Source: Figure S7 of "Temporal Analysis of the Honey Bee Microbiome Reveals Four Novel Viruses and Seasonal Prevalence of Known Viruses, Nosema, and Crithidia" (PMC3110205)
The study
The authors sampled 20 colonies of a migratory US beekeeping operation over 10 months and screened the bees for viruses, bacteria and parasites with a custom microarray, PCR, qPCR and deep sequencing. They also cultured one parasite, the trypanosomatid Crithidia mellificae, to characterise it by microscopy and sequencing.

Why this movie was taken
It is part of the basic description of this parasite. Strain SF was isolated from dissected intestines of honey bees from a San Francisco colony and grown in a brain-heart-infusion-based medium at 27°C. Live, untreated parasites were filmed by transmitted light on a Leica DM6000 microscope (100× objective, Hamamatsu camera). There is no stain or fluorescent marker; the image is greyscale, a single panel, 320 by 240 pixels. Frame interval, total duration and scale are not given, and no clock, scale bar or label is visible in the supplied frames. Many frames in the file are repeats (about 361 distinct out of 1690). Figure S6 is a companion movie with the same caption.

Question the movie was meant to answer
What do live cells of this parasite look like, and what, if anything, do they do over time?

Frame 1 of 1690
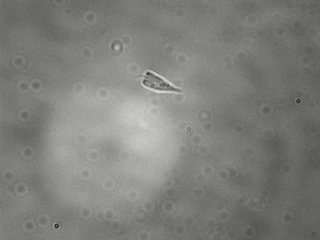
A single live *Crithidia mellificae* cell, a flagellated gut parasite of honey bees, is in focus here, with its broad anterior end narrowing to a pointed posterior. In trypanosomatids generally, a corset of microtubules under the plasma membrane holds such a shape, and one flagellum grows from a basal body, linked to the mitochondrial DNA (kinetoplast), and leaves through a pocket at the anterior end. Its beat usually runs from tip to base, so the flagellum leads and pulls the cell forward; in the insect gut, related species also use it to attach to the lining.

This cell shows a thin filament projecting from a notch in its blunt end, which marks that end as anterior and the notch as the probable mouth of the flagellar pocket. Only a short stretch is visible, so the flagellum may be short, out of focus or blurred by beating. The notch separates two lobes. That could simply be the pocket's rim, but trypanosomatids also divide lengthwise from the anterior end, so early cleavage is possible; one frame cannot decide. The cytoplasm is granular, but without stain I cannot identify nucleus or kinetoplast.

The movie asks how an untreated cell behaves in culture: whether it beats, swims, changes shape or divides.

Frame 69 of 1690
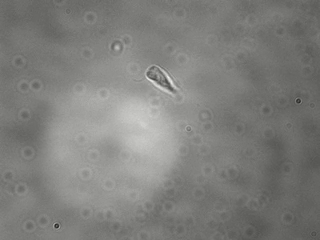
The parasite is alive and its flagellum is active, but it rocks in place instead of swimming away. The body swings one way, tips back by about frame 46, then swings again, while the posterior tip stays in nearly the same small area. The flagellum now shows as a curved filament clearly longer than the stub seen at first, and its position and curve differ between views, as expected if it is beating. Dynein motors sliding its microtubules probably supply the force. Why the cell makes no headway is less clear: the posterior may be stuck to the glass, or the beat may be irregular, as when trypanosomatids reorient. Passive jostling seems less likely, given the reversals.

The anterior end now looks rounded, with no notch. This weakens my suggestion of early cleavage, because a division furrow should not vanish; the notch was more likely the pocket rim, seen from one side as the cell rolled. The tapered shape otherwise persists, consistent with a stiff microtubule corset.

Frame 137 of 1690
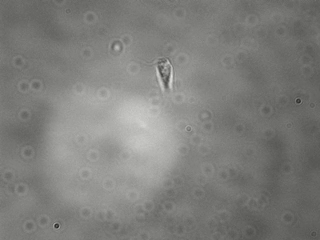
The parasite rocks back and forth while it turns, gaining ground with each swing. The body tips more upright by frame 76, falls back by frame 91, tips again by about frame 100 and again near 112, with partial returns around frames 118 and 133, and by frame 136 its heading has changed by about 40 degrees. Its flagellum is probably steering it. In the more upright views the flagellum, where visible, lies out to one side, as in the S-shaped bend at the end; in the returns at frames 91, 118 and 133 it arcs ahead. The body thus seems to turn opposite to the sweep, as a free cell should.

In *Crithidia* and *Leishmania*, switching from tip-to-base waves to asymmetric base-to-tip beats can reorient the cell (PMC5110981); here the sampling is too sparse to show wave direction.

The posterior tip moves opposite to the anterior end, so the body pivots nearer its middle. This weakens my earlier idea that the posterior is stuck to the glass. The body looks shorter and its tip fades, more likely from tilting out of focus than contraction. I see no furrow or lasting second flagellum, so nothing indicates division.

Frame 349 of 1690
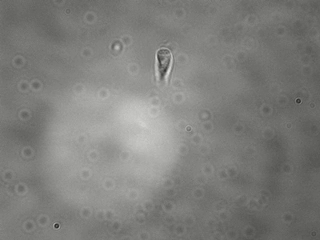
The parasite creeps anterior end first by about a quarter of its visible length, tip included, while still rocking. A tiny free particle near its rear travels the same way by a similar distance, so moving fluid can account for most of the creep, and it is not good evidence that the flagellum is pulling. Because the posterior moves too, firm attachment there looks still less likely.

The flagellum does drive the rocking, probably. It crosses the front after about frame 170 and projects from the opposite flank by frame 208, with a wavy bend at frame 243. It then hooks back to its old side by frame 286, as the body tips about 20 degrees the other way, and returns by frame 301, as the body swings back. Each turn of the body is opposite to the flagellum's sweep, which suits a reaction to its stroke, although a trailing flagellum could look similar.

The anterior end alternates between lobed and smoothly rounded, which favours some rolling or tilting and again argues against a cleavage furrow. The tapered body otherwise keeps its form, so I see no sign of division.

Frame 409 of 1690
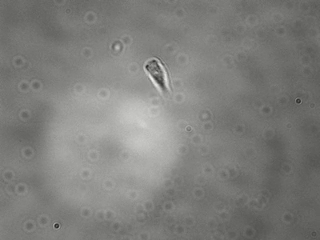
The parasite is carried backward, posterior tip first, by about a quarter of its visible length. The free particle near its rear reverses at almost the same time and moves the same way, nearly twice as far. A change in fluid drift therefore explains the retreat better than a reversed flagellar beat, and drift probably also gave the earlier creep.

The flagellum meanwhile stays active and the body rocks against it. The flagellum lies to one side by frame 361 as the body tips the other way, crosses to the opposite flank by frame 376 as the body swings back by about 25 degrees, then reappears on the first side at frames 391–397 as the body straightens. It arcs over the front at frame 406, and the body swings about 25 degrees toward the first side by frame 409. Such opposite movements are what a flagellar sweep should produce in a free cell, although wave direction stays unresolved.

A thin line follows one flank of the body even while the flagellum projects from the other side, so it is probably an optical edge fringe. The body keeps its taper, with no sign of division.

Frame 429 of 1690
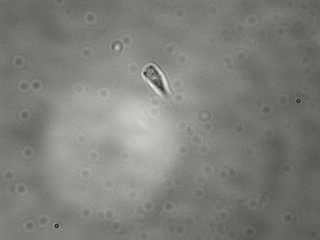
The parasite keeps turning in the same direction as its last swing, by a little under ten degrees, while drift continues to carry it backward. The whole cell, posterior tip included, slips back by roughly a tenth of its length, no more slowly than before. The nearby free particle moves the same way by a similar amount, so fluid motion is the likely cause, and a hold at the tip is unlikely.

No flagellum is visible ahead of the cell, so I cannot tie this slow turn to a particular beat; the flagellum may be beating out of focus, or the flow may turn the body slightly. The thin line persists along the flank opposite the swing. It shows no travelling bend and moves with the body, so an edge fringe remains likelier than a flagellum swept back along the cell. The rounded anterior end and smooth taper do not change, which suggests little roll over this stretch.

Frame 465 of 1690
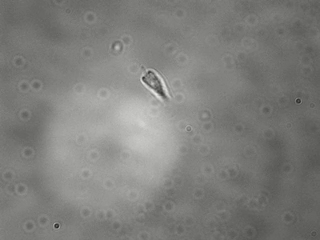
The parasite's flagellum comes back into view ahead of the cell, while the body keeps drifting backward with only slight rocking. The axis changes by just a few degrees, turning a little more upright at about frame 454 and back by frame 460. The flagellum first reappears at frame 451, pointing ahead with a dark spot at its far end; it is foreshortened beside a lobed anterior end at frame 454, longer and curved by frame 460, then shorter at frame 465. That suits a beating flagellum moving in and out of focus, though rolling of the cell could also expose it.

The line along the opposite flank remains while the flagellum projects forward. This again favours an edge fringe, since a second flagellum should bend independently.

The whole cell slips back and sideways by about a seventh of its length, front and tip together, and the nearby free particle moves in the same general direction. Drift therefore remains the simplest cause, and any beat is not producing forward progress.

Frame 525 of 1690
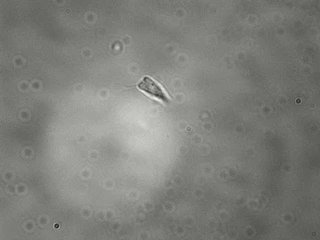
The parasite turns by nearly 20 degrees as its flagellum sweeps forward. The body first tips slightly more upright by frame 484. The flagellum, ahead of the cell until about frame 478, is next seen pointing back along one flank at frames 493–499; it then swings forward through frame 505 to lie almost straight ahead by frame 514, while the body turns the opposite way and then partly recovers by frame 525. Although the anterior end moves toward the flagellum's side, the two rotate in opposite senses, so a reaction to the stroke fits this turn as well as the earlier ones. The posterior tip moves little, so the pivot lies near the rear.

The cell makes no headway. It continues to slip backward and sideways, as the free particle does over the same stretch, so drift still dominates its position.

At frame 514 the filament looks like two close parallel lines. That is probably one beating or defocused flagellum, but a second flagellum, as forms before division, is not excluded. The anterior notch is clear again, yet the filament emerges to one side of it, which weakens my reading of the notch as the pocket mouth. No furrow deepens.

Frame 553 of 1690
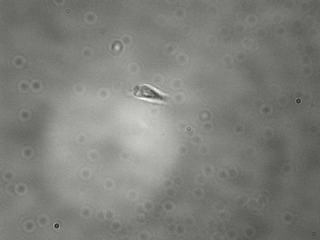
The parasite keeps turning toward the side its flagellum was on, and now probably also rolls about its long axis. The anterior end sweeps through roughly 20 degrees, slowly at first and then mostly between frames 534 and 544, while the posterior tip hardly moves. The cell pauses until about frame 548, and by frame 553 its body looks clearly narrower without getting longer. Stretching is therefore unlikely, and a flattened body turning edge-on would fit, although tilt or a focus change could contribute.

The flagellum is curved until frame 534, lost at frame 539, then faintly ahead of the cell at frames 544 and 548, as expected of a beat moving in and out of focus. It then seems to emerge near the anterior notch, which revives my reading of the notch as the pocket mouth, seen from different sides as the cell rolls. The doubled filament persists faintly at frame 530 but is not consistent, so blur remains likelier than a second flagellum.

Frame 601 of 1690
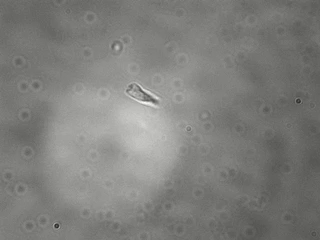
The parasite reverses its long turn while its flagellum sweeps across the front. It finishes the old swing by about frame 560. The flagellum reappears near frame 568, angled off one anterior corner, and by frame 589 has swung across the front toward the other side; over the same frames the body rotates the opposite way by roughly 30 degrees or more, then partly recovers. Opposite rotation of flagellum and body fits a reaction to the stroke, though wave direction remains unresolved. The posterior tip swings opposite to the front, so the pivot has moved back toward mid-body, and any hold at the rear was temporary at most.

The whole cell ends about a seventh of its length further forward, mostly after frame 577. The free particle does not advance along that line, so some flagellar pulling is plausible, but one jittering particle cannot exclude drift over so short a distance.

The body is broad at frame 585, narrow near frame 590 with a single hooked flagellum, then wider and notched at frame 601, when the flagellum is lost from view. These rapid, reversible changes support rolling. The notch is again a changing view, not an advancing division furrow.

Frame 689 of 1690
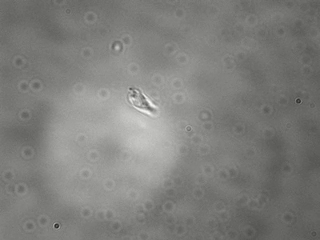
The parasite is still rocking without swimming, and it now probably tilts out of the focal plane. A curved flagellum extends from one anterior corner by frame 610 and reaches further forward by frame 616, when the body has turned by about ten degrees; the body swings back by frame 619. It turns again at frame 640 and more lastingly between frames 645 and 660, ending roughly 15–20 degrees from frame 601. The cell also slips sideways and slightly back by about a sixth of its length, losing some of the earlier advance. The free particle shifts along with it by a similar amount, so fluid drift is a likelier cause than backward beating.

From frame 658 the body looks somewhat shorter, its tip blurs, and dark and bright granules stand out near the anterior end. A tilt placing different cytoplasm in focus explains this better than rapid vesicle formation, though real internal movement or early cell damage is not excluded. A dark dot ends the clearly visible filament at frame 640 and sits just ahead of the anterior end at frame 658, so it is probably a stretch of flagellum seen nearly end-on as it bends out of the plane. The frame 645 notch is no longer clear, so I see no progressing division.

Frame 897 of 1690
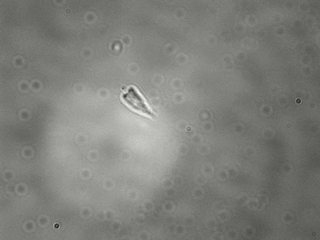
The parasite swings back into the focal plane and keeps rocking without sustained swimming. It barely changes until about frame 748. By frame 757 the cytoplasm looks smoother, the posterior tip is sharper, and a single thin flagellum projects from one anterior corner. This recovery supports tilt, not damage or new vesicles, as the cause of the earlier granular look.

The cell then makes its largest swing of this stretch. It tips more upright by frame 784, with the flagellum bent out to one side, then turns more than 25 degrees the other way by frame 799, when the flagellum is lost from view, and swings back within a few frames. The body looks longer after this, and levelling out explains that better than swimming. From about frame 817 it largely holds its angle.

From frame 829 a dark dot sits at the edge of the anterior notch. It is probably the flagellum seen nearly end-on as it leaves the pocket, which favours the notch as the pocket mouth, though a small membrane bleb is possible. The notch persists between two lobes but does not clearly deepen, so division is not shown.

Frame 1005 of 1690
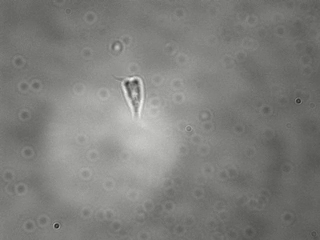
The parasite rocks back and forth through roughly 15–25 degrees, more strongly than just before, and drifts slowly forward. The axis alternates repeatedly until about frame 982, then swings about 30 degrees, with one partial return, by frame 1005. In this last swing the posterior tip sweeps sideways while the anterior end moves less, so the pivot lies toward the front and the tip is not held. The flagellum lies out to one side when the body is more upright, at frames 916, 943 and 1005, and ahead or toward the other side when the body tips back, at frames 934 and 958. Body and flagellum again move in opposition, as a flagellar stroke would cause. The forward shift, about a sixth of a body length, is matched by the free particle, so it is probably drift.

The dark dot gives way by frame 904 to a filament at the same place, which supports a flagellum seen end-on rather than a bleb. Two faint parallel lines lie ahead of the cell from about frame 970 to 994, evenly spaced along their length. Only one filament is clear at frame 1005, so a single defocused flagellum is likelier than two. The notch does not deepen, so division is still not shown.

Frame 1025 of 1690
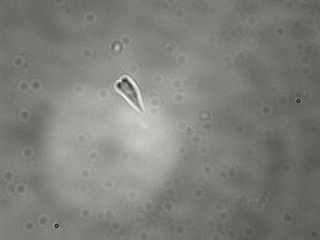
The parasite swings back, reversing its last turn: the body rotates about 25 degrees toward the side where the flagellum lay bent. It holds still until frame 1008, turns in quick steps by frames 1012 and 1015, pauses, then turns again by frame 1022 and nearly stops. The anterior end moves to that side while the posterior tip moves the other way, so the pivot is near mid-body, with no sign of a held tip.

The flagellum lies sideways at first, points ahead as a faint double line at frame 1012, and by frame 1022 shows only as a short trace beyond the opposite lobe. If these views show one flagellum sweeping across the front, drag on that sweep would turn the body the opposite way, as seen here and in earlier turns. A roll could also change its apparent side, and sampling is too sparse to resolve a stroke.

A dark dot at the notch at frames 1015–1018 again fits a flagellum leaving its pocket. The notch looks sharper, but no furrow advances down the body.

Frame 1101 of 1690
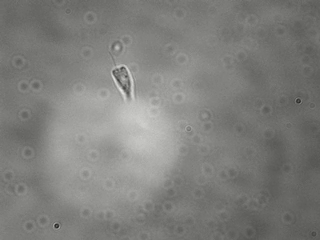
The parasite now makes its steadiest forward progress so far, with its single flagellum leading, and this time drift does not explain it. The whole cell advances anterior end first by roughly a quarter to a third of its visible length, the tip included, while the free particle gains nothing along that direction and moves mainly sideways. A flagellum pulling from the front is the likelier cause, although one particle, moving in and out of focus, is a limited gauge of the flow.

The flagellum lengthens into view by frame 1050, is wavy at frame 1063, leans to one side at frame 1076, looks short at frame 1088 and is long and nearly straight at frame 1101. These shapes fit continued beating, but sampling still hides wave direction.

The body first tips slightly, then straightens by about 20 degrees, mainly between frames 1057 and 1081, as its rear sweeps sideways behind the front, so the tip is not anchored.

At frames 1050 and 1063 the filament runs into the anterior notch, the best evidence yet that the notch is the flagellar pocket mouth. The notch then flattens, so it is not an advancing furrow. The blurred, blunter tip probably reflects tilt.

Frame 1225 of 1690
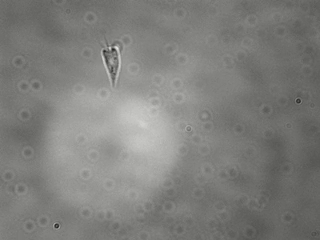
The parasite keeps progressing anterior end first by about half a body length, extending its steadiest run so far, with a flagellum still leading. The tip advances mainly until frame 1184, so the final gain of the front by frame 1225, when the tip sharpens and the body looks longer, is probably partly levelling into focus. The free particle moves the same way at first but covers much less of the distance, and hardly advances after about frame 1162. Drift thus helps, but flagellar pulling probably supplies much of the run.

The body first turns by about frame 1135, then straightens by roughly 30 degrees by frame 1225 as its rear swings in behind the front, as if the body were trailing a leading pull.

Two filaments lie ahead of the cell at frame 1225, with fainter hints at frames 1156 and 1204. Only one clear filament is present at frame 1222, just before, so a single beating or defocused flagellum remains likelier than a new second one. The notch reappears, but no furrow advances.

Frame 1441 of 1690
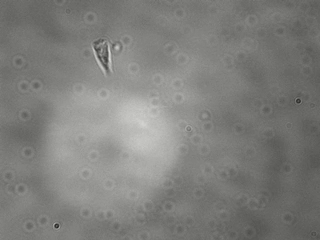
The parasite rocks while creeping on more slowly, now by little more than drift. The cell shifts forward by about a quarter of a body length in all, and the free particle travels a similar distance the same way, so the flagellum need not be pulling it along. The front gains less than the tip and the tip looks blunt from about frame 1333, so tilting is likelier than contraction.

The flagellum is still active. The axis swings by about 25 degrees by frame 1285 and returns by about frame 1309. At frame 1342 a single wavy flagellum is bent sideways from the front; by frame 1360 it hooks over the opposite corner as the body tips about 15–20 degrees the other way; by frame 1378 it arcs back across the front and the body has swung back by 25 degrees. Body and flagellum move in opposition, as a stroke should produce. The thin arc close over the front through frame 1441 is therefore probably this bent flagellum, although an edge fringe could contribute.

Two faint parallel lines at frame 1297 give way to the single filament at frame 1342, which argues against a second flagellum. The round body beside the front stays put as the cell moves past, so it is not a bud or shed vesicle. The notch flattens, then the front looks lobed, but no furrow advances.

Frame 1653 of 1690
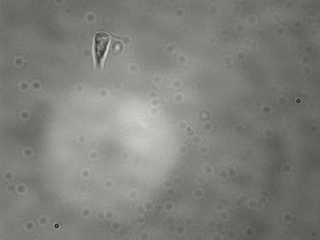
The parasite pauses, then turns back and forth before shifting forward again. Until about frame 1545 it only rocks gently. By frame 1549 the flagellum hooks over one corner and the body tips about 20 degrees the other way; by frame 1564 the flagellum has crossed to the opposite side and the body has swung back. It then turns more lastingly, by about 35 degrees between frames 1564 and 1582, while the posterior tip sweeps the opposite way, so the pivot is again near mid-body. At frame 1609 the flagellum leans to the first side, and as it crosses over by frame 1653 the body turns back by 15–20 degrees. Repeated opposite movements of flagellum and body fit a reaction to its strokes better than a steady pull on one corner.

After frame 1582 the whole cell moves forward by about a sixth of its length. The free particle can no longer be followed well, so pulling and drift cannot be told apart here.

The body curves near frames 1582 and 1618, perhaps flexing or tilting. A sharp tip, notch and prominent granules appear between frames 1609 and 1624, but they fade by frame 1653, so a roll or tilt through focus is likelier than internal change or cleavage. The filament looks double and broad at frame 1582 but single at frames 1609 and 1653, so one flagellum is the likelier reading.

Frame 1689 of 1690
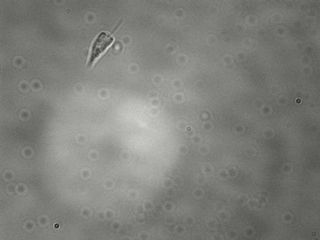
The parasite and its flagellum swing into line with each other. At first the flagellum sticks out sideways from the anterior corner; it then sweeps forward, mostly between frames 1659 and 1665, while the body turns about 15 degrees the opposite way, and a little further by frame 1689. The posterior tip sweeps opposite to the front and the cell gains almost no ground, so this is reorientation, not swimming. Opposite rotation fits a reaction to the flagellum's sweep, as in earlier turns, although a flagellum bent passively by a turning body could look similar.

The flagellum is a single curved filament at frame 1671, a short trace at 1677 and straight by 1683, as expected of continued beating. By frame 1689 it looks like two close parallel lines, but the recent single view makes blur or diffraction likelier than a second flagellum. A dark spot and cleft at its base in the last two views fit a pocket mouth.

Over the whole movie, this untreated cell rocked and turned with its flagellum active, kept its tapered form, and was largely carried by drift apart from one clearer forward run. It did not visibly divide.

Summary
This single trypanosomatid is built for flagellum-led movement, but it mostly rocks and turns. Its tapered body is probably held by a microtubule corset, and its flagellum leaves a notch at the anterior end, probably the flagellar pocket mouth. No clock is shown, so times are frame numbers. A tiny free particle beside the cell reports the fluid. It shared the cell's slow creep until about frame 345, its long retreat until about 760, and its slow forward shift until 1005, so these displacements are largely drift. From about 1025 to 1225 the cell advanced, flagellum leading, by roughly three quarters of a body length, well beyond the particle, which is the best evidence of active progress. Later creep again matched the particle while it could be followed (to about 1510). Throughout, the body rocked opposite to the flagellum's sweep. Net displacement was roughly one and a half body lengths, and the heading changed by about 100 degrees. Changing flagellar curves fit dynein-driven beating, but sampling hides wave direction. Width and granularity changed reversibly, favouring roll and tilt over remodelling. The cell did not visibly divide.

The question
Partly answered. The movie shows clearly what one live cell looks like: a granular, teardrop-shaped body with a blunt, sometimes notched anterior end, a pointed posterior and a thin anterior flagellum (frames 1, 1101, 1689). It also shows behaviour: rocking and turning in place (76 to 136, 1005 to 1025), flagellar sweeps from side to side (286 to 301, 1342 to 1378) and one run of probable active progress (1025 to 1225). The backward slip after 349 is passive or nearly so. The movie does not resolve speed, beat frequency, wave direction, nucleus or kinetoplast, because time, scale and stain are missing. A second cell in the companion movie also turns without swimming away, but two cells cannot represent the culture, and the lack of division here says nothing about its growth.

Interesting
1. The body turned opposite to the flagellum's sweep, whether that carried the front toward the flagellum (493 to 514) or away from it (136). In *Leishmania*, asymmetric base-to-tip beats turn the cell without translation (PMC7595685, PMC5110981), so this cell may be using that mode much of the time. A flagellum trailing passively behind a turning body is the main alternative. Confidence: moderate for the opposition, low for the beat mode. Test: high-speed imaging with many tracer beads, away from and near surfaces.

2. The cell hardly outpaced a drifting particle, although free-swimming *L. passim* in other cultures is described as rapidly motile (PMC10957890). It may be confined near glass, or beating in an irregular way. One particle is a weak gauge of flow. Confidence: moderate that drift dominates most displacement. Test: track many cells and beads together.

3. The flagellum sometimes looked double (514, 970, 1225, 1689), but a single filament appeared just before or soon after in most cases (1222 before 1225, 1005 after 970), so one defocused or beating flagellum is likelier than a new one. Confidence: moderate. Test: stain flagella, basal bodies and DNA, and follow such cells through division.

4. The tapering tail persisted through repeated turns, and the companion cell's tail is longer and thinner still. Strain SF is now listed as *Lotmaria passim* (PMC6497781), and a drawn-out tail may be typical of it. Confidence: high for the reassignment, low for identifying species by shape. Test: compare many cells of SF and authentic *C. mellificae* under identical culture, with sequence confirmation.

